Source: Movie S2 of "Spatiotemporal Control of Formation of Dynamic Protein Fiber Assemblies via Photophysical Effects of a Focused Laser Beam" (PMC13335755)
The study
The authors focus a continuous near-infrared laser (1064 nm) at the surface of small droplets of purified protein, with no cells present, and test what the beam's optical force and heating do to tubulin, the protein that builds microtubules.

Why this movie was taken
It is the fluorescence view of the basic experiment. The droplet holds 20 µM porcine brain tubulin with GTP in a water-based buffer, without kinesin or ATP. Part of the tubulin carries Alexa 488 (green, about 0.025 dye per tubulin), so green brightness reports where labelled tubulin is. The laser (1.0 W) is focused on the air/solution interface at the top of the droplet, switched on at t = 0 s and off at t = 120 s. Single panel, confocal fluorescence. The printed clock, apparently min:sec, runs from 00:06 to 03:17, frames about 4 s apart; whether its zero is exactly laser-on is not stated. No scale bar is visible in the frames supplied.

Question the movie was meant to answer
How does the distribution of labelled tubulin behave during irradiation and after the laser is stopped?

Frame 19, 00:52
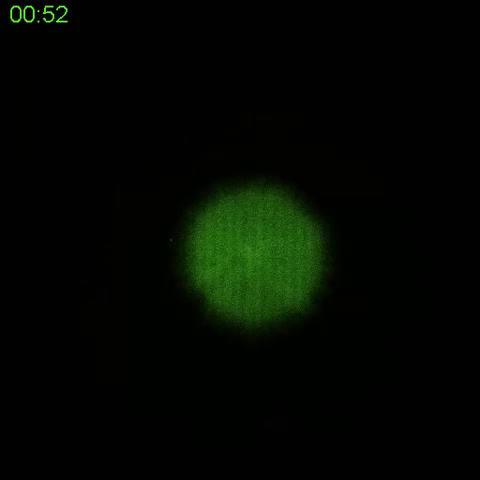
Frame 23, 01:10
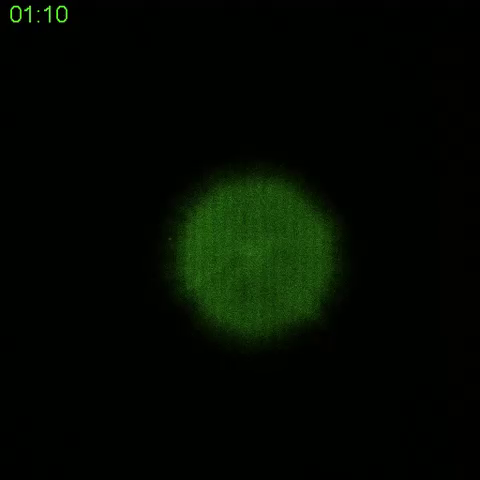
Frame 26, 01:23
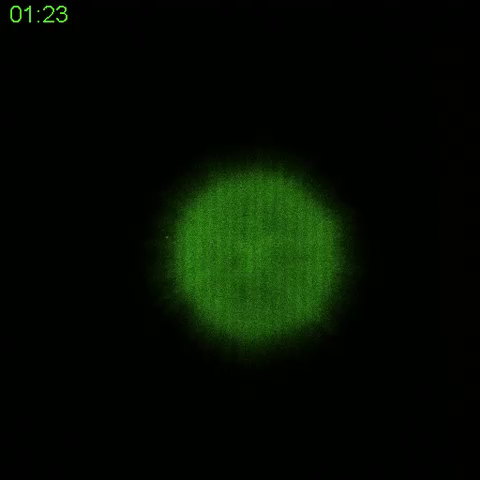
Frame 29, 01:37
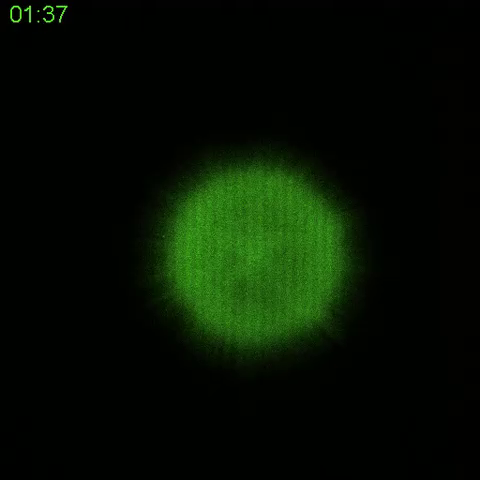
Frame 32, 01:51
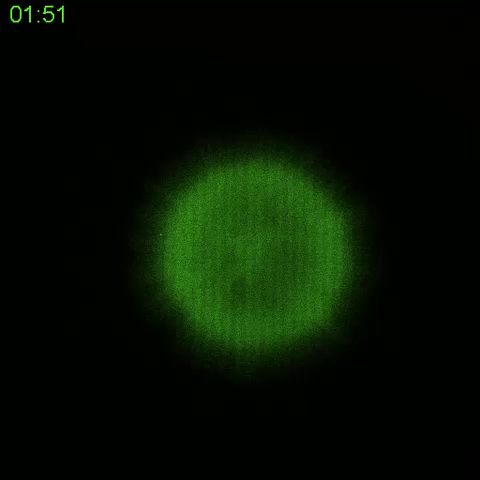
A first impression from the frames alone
Once the rim engulfs it, the speck rides outward at about half the rim's speed: the sheet may stretch as well as grow at its edge. Seen: from about 01:01 to 01:14 the speck is nearly still while the margin advances toward it. From about 01:14 to 02:00, once the fringe and then the margin reach it, it moves steadily outward by very roughly half the margin's advance (contact-sheet reading). The disc centre does not drift. Inference: if the speck is embedded, pure addition at the rim predicts no movement and uniform stretching predicts movement nearly equal to the rim's. An intermediate value suggests both, for example insertion of tubulin throughout the sheet, filament elongation inside it, or outward surface flow carrying a soft sheet. This qualifies my summary's rim-addition reading, which rested on inner streaks hardly moving.

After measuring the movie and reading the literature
Speck in laser-grown microtubule disc drifts outward
In one motor-free run, one speck that stuck to the fuzzy edge of a laser-grown microtubule disc was then carried outward at about 40% of the edge's speed, and the disc's inner texture also shifted outward, which suggests that assembled material moves as well as being added at the rim.

Does a laser-grown microtubule disc enlarge only at its rim, or does assembled material also move? The test that would decide, bleached marks or many beads, is absent from these files. What exists is one speck in one run, plus image texture.

The core observation holds with corrections. The speck is swept inward at about 11 px per frame and stops sharply at the outer fringe at frame 19. It then moves outward from radius 85.6 to 96.8 px by laser-off, while the half-maximum rim goes from 70.9 to 104.4 px. The overall ratio is 0.38, uneven (0.19, 0.60, 0.25), not a steady half. The half-maximum rim passes it only at frames 29-30, so most of the ride is in the fringe. After capture it strays from a smooth path by only 0.16-0.38 px, so it is very probably held; whether by the sheet or only by its surface is not shown.

The paired transmission movie of the same run, S1, and its unfiltered version, S15, add texture. Patches starting at radius 50, 65 and 80 px move outward 0.43, 0.74 and 0.91 px per frame in S1 (34 of 35 patches outward) and 0.48, 0.65 and 0.85 in S15 (35 of 36), with about zero outside the disc in S15. Total local displacement over frames 20-32 resembles the speck's.

Several results go against a simple reading. Texture at the speck outruns it early and lags it late. Filtered S1 shows outward shift outside the disc in one test, as large as inside. Speed profiles with radius differ between methods, so radial stretch is undecided. In the one other testable run, S4, two of two rim specks move outward, but at about 0.7 and 1.1 of rim speed, and an interior inclusion at about 0.15. The 0.4 ratio therefore does not repeat.

Static material with pure rim addition, and dilation explaining all growth, both fit the main run poorly. The cause is untested: growth within the sheet, a push from the round object growing at the centre, or tilting of an umbrella-shaped aggregate remain possible.

In the text, Fig 1 and Fig S1 the source reports overall growth and release only; Methods and several supplementary images were not seen. The nearest opened paper describes frog-extract asters in which motor-driven outward sliding is slower than peripheral growth. What remains new is a possible motor-free case, from a single speck in a single run: a modest lead.

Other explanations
1. Rim addition on a static sheet: about 12%. Predicts a fixed captured speck; it moves 11 px outward, and texture moves too (34). The slow S4 inclusion fits this rival.

2. Uniform dilation explaining all growth: under 5%. Predicts ratio near 1; measured 0.38.

3. Push by the round object growing at the centre (bubble or hole) as main driver: about 18% (a cause of real motion, so separate from growth inside the sheet). For: fitted radius about 4 to 14-15 px over frames 20-34, similar speed, slows late (crude ring fit). Against: streaks move before it is large (27); S4 core hardly grows while rim specks move out (28, 35); area-conserving push gives only about 0.08 px/frame at r=90 (inference).

4. Projection: the aggregate is umbrella-shaped; tilting spokes or a focal plane cutting a rising dome could shift features outward: about 18%. Not excluded.

5. Speck held on the fringe surface or tips and moving independently of the sheet: about 10%. For: the timing mismatch with texture (29), and the ride being mostly ahead of the half-maximum rim (6).

6. Freely floating particle, stage drift, magnification or filter artefact: about 5% together. Jitter too small, inward flow before capture (6, 29), centre drift removed, raw S15 agrees (34); fixed fringes limit the outside control.

Percentages are judgements and overlap slightly.

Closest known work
PMC7759381 (opened at passages) is nearest: in frog-egg-extract asters the periphery grows at about 30 um/min while tubulin speckles slide outward at about 3 um/min; organelles move in at the periphery and mostly halt. Same: rim outruns outward-moving material. Differs: dynein and actomyosin act there; here purified tubulin under a laser, no motor added. Left as new: a possible motor-free case, from 1 speck in 1 run.

PMC13335755 (opened): source; outward growth and area, no internal motion found.

PMC7147791 (abstract only): radial tubulin spherulites in evaporating droplets without motors; no internal motion in the abstract.

PMC5207775 (abstract only): model of asters expanding as travelling waves.

PMC9464242 (abstract only): interface trapping that organises gold particles outside the focus.

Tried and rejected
Ring-wise correlation recovers synthetic shifts but gives a flatter profile than patches, so no radial strain is claimed. Eight-sector test in filtered S1 is nonzero outside the disc (27), so raw S15 is the cleaner control. A first reading that speck and texture speeds follow the same time course is dropped: intervals disagree (29). Following the speck after laser-off: the aggregate turns out of focus at frame 35 (8). S4 speck identities before frame 136 were unstable and dropped (30). Vertical stripes in the disc are imaging artefacts and not used.

